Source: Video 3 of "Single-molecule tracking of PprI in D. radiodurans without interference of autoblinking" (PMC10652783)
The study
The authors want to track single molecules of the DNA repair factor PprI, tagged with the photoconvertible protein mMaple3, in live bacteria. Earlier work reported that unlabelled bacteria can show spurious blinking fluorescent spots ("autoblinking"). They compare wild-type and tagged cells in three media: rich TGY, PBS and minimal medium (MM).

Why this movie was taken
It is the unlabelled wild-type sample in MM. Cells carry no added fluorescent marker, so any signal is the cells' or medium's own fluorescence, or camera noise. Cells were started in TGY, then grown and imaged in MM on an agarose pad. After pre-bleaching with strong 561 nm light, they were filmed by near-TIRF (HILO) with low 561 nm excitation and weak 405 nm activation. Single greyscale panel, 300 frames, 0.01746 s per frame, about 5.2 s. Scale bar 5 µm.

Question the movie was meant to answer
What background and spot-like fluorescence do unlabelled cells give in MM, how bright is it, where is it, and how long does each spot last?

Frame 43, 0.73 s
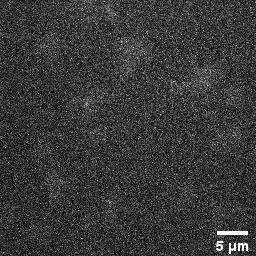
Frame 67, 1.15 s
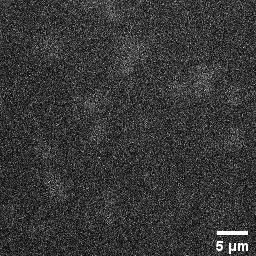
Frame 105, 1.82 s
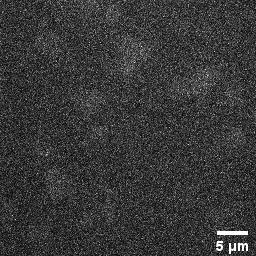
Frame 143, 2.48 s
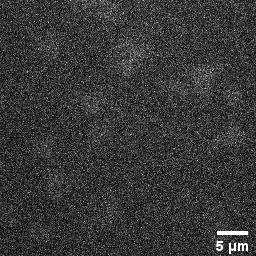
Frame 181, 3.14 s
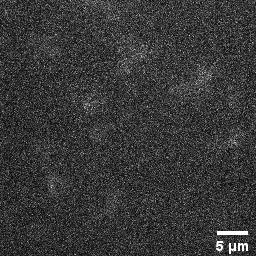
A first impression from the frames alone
One unlabelled site stays lit for about 2.8 s and is then lost within one exposure. Frames and notes: a weak compact excess appears after about 0.7 s, stays at one place within about 0.1 µm, goes dark at 3.42-3.44 s, returns at 3.46-3.47 s and does not come back. Most clear blinks last one exposure (0.017 s). Established: autoblinking in this species was explained by brief membrane binding of medium fluorophores, which does not by itself predict a dwell of seconds. Inference: a tightly bound or slow-bleaching emitter, or a high-affinity site visited repeatedly. It would pass for immobile, DNA-bound PprI-mMaple3 in a tracking analysis.

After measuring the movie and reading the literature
One unlabelled spot glows for 2.8 seconds
In one unlabelled bacterium a single fixed point glowed faintly for about 2.8 seconds, flared in its last six frames and went out within one frame; long-lasting fixed background spots were already known in this species, but this one is so dim that a spot-detection threshold breaks it into short pieces.

Three tests that would settle the cause could not be run: a 561 nm power series, faster frames and a medium-free control. What follows is one site in one cell, plus counts from three unlabelled movies.

Unlabelled Deinococcus radiodurans shows brief background blinks, explained as medium fluorophores touching the cell wall for tens of milliseconds. The reader claimed that one site stayed lit for about 2.8 s and was lost in one exposure.

The observation holds. The trace is zero to frame 41, about 23 grey levels to 158 and 35 to 194, then 108 for two frames, zero for two, 103 for two, and zero to the end. The 159 frames make 2.78 s. The spot is PSF-sized, keeps its excess without its brightest frames, and is the strongest long event in the field. Only the end is demonstrably abrupt. Mean positions of dim and bright frames agree to about 50 nm, but frame 165 sits about 136 nm away. A two-state model splits the span near frames 94-104; chance allows that dip. A nearby point also rose slightly, while the cell as a whole did not.

The best reading is one fluorophore, or a few, held in place for seconds. Steady emission is rejected, and so are whole-frame visits by bright molecules. Flicker with on-times near 1.7 ms fits the scatter, but not the lag-2 autocorrelation or the final flares, and a steady dim emitter with bursts fits the scatter as well. Single emitter, membrane binding and flicker are inferred.

Long-lit sites occur in all 3 unlabelled movies: 7 in MM, 21 in TGY, 6 in PBS, against 0, 1 and 0 after shuffling. Of these, 22 of 34 are PSF-sized and 8 of those last at least 115 frames; none of the 16 in TGY and PBS ends as sharply.

The source paper shows part of this: 85 of 165 autoblink tracks are immobile, with patches at a wild-type cell edge, but its durations stop near 19 frames, mean 1.41. Floc'h et al. 2018 already described a few immobile autoblinkers visible beyond 1 s. What is left is a longer, dimmer example of a known kind.

The warning about tracking is partly supported. My linker yields four immobile tracks at this site at 3 sigma and none at 4. Across sites, 19 of 22 show no run of 20 frames above 3 SD, and 22 of 22 none above 4 SD. Thresholds can therefore shorten apparent durations, though a looser above-background rule still gives a 61-frame run here. I did not have the authors' code.

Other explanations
(1) One pocket revisited by many fluorophores. Full-brightness visits with mean dwell 1.4 or 3 frames are rejected by simulation (SD 33-50, median 3-19, against 21.7 and 23.5). Millisecond or dim revisits, or gaps of up to about 10 frames, are not excluded; the HMM split and the frame-165 offset favour it. About 0.25. (2) Steady dim emitter plus separate bursts at the same spot: simulated at 10% bursts, SD 17.6-24.5 and median 19.7-26.4 include the observed values, but it predicts 2-9 frames >80 before frame 195 against 1 seen; it also misses the lag-2 autocorrelation. About 0.13. A purely steady emitter (SD 12.8-16.1) or two steady levels (13.6-17.1) is rejected. (3) Artefact (drift, focus, cell haze, bad pixel): drift <=0.04 px, cell ring flat, PSF-sized, zero before and after; about 0.02. One exponential with the published ~18 per s unbinding would make a 2.78 s dwell essentially impossible (about e^-50, inference), so a slower class or rebinding is needed.

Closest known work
PMC6145920 (Floc'h 2018, opened): unlabelled D. radiodurans; 'a few immobile molecules remained visible for more than 1 s (number of localizations >20; Fig. S11), producing autoblinking hotspots'; about half of tracked molecules nearly immobile; apparent bleaching/unbinding ~18 per s. Same: long-lived immobile spots in unlabelled cells of this species. Differs: 0.8 kW/cm2 there, 0.075 kW/cm2 here; its Fig. S11 was not available to me, so it may show similar traces. Left as new: one 2.78 s, mostly sub-threshold example in MM. PMC10652783 (source, opened): immobile autoblinks, durations up to about 19 frames. PMC6321339 and PMC10356854 were seen in search only, not opened.

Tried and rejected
Rejected: drift, duplicated frames, saturation, cell-wide haze, shuffled-frame chance, bright frames alone driving the mean; whole-frame full-brightness visits; a steady emitter, one or two levels. Undecided: a gap near frames 94-104; one emitter against several within about 100 nm; millisecond flicker against dim state plus bursts. Withdrawn from my first version: that onset is abrupt, that all neighbour signal is flat, and that flicker on-times up to 0.2 frame fit. 'Would pass as immobile PprI': only at permissive thresholds. 4x4-pixel duration rule: longest run above off-mean 116 frames but noise alone gives 19; +1 SD 61 against 3; +3 SD 13 against 0.

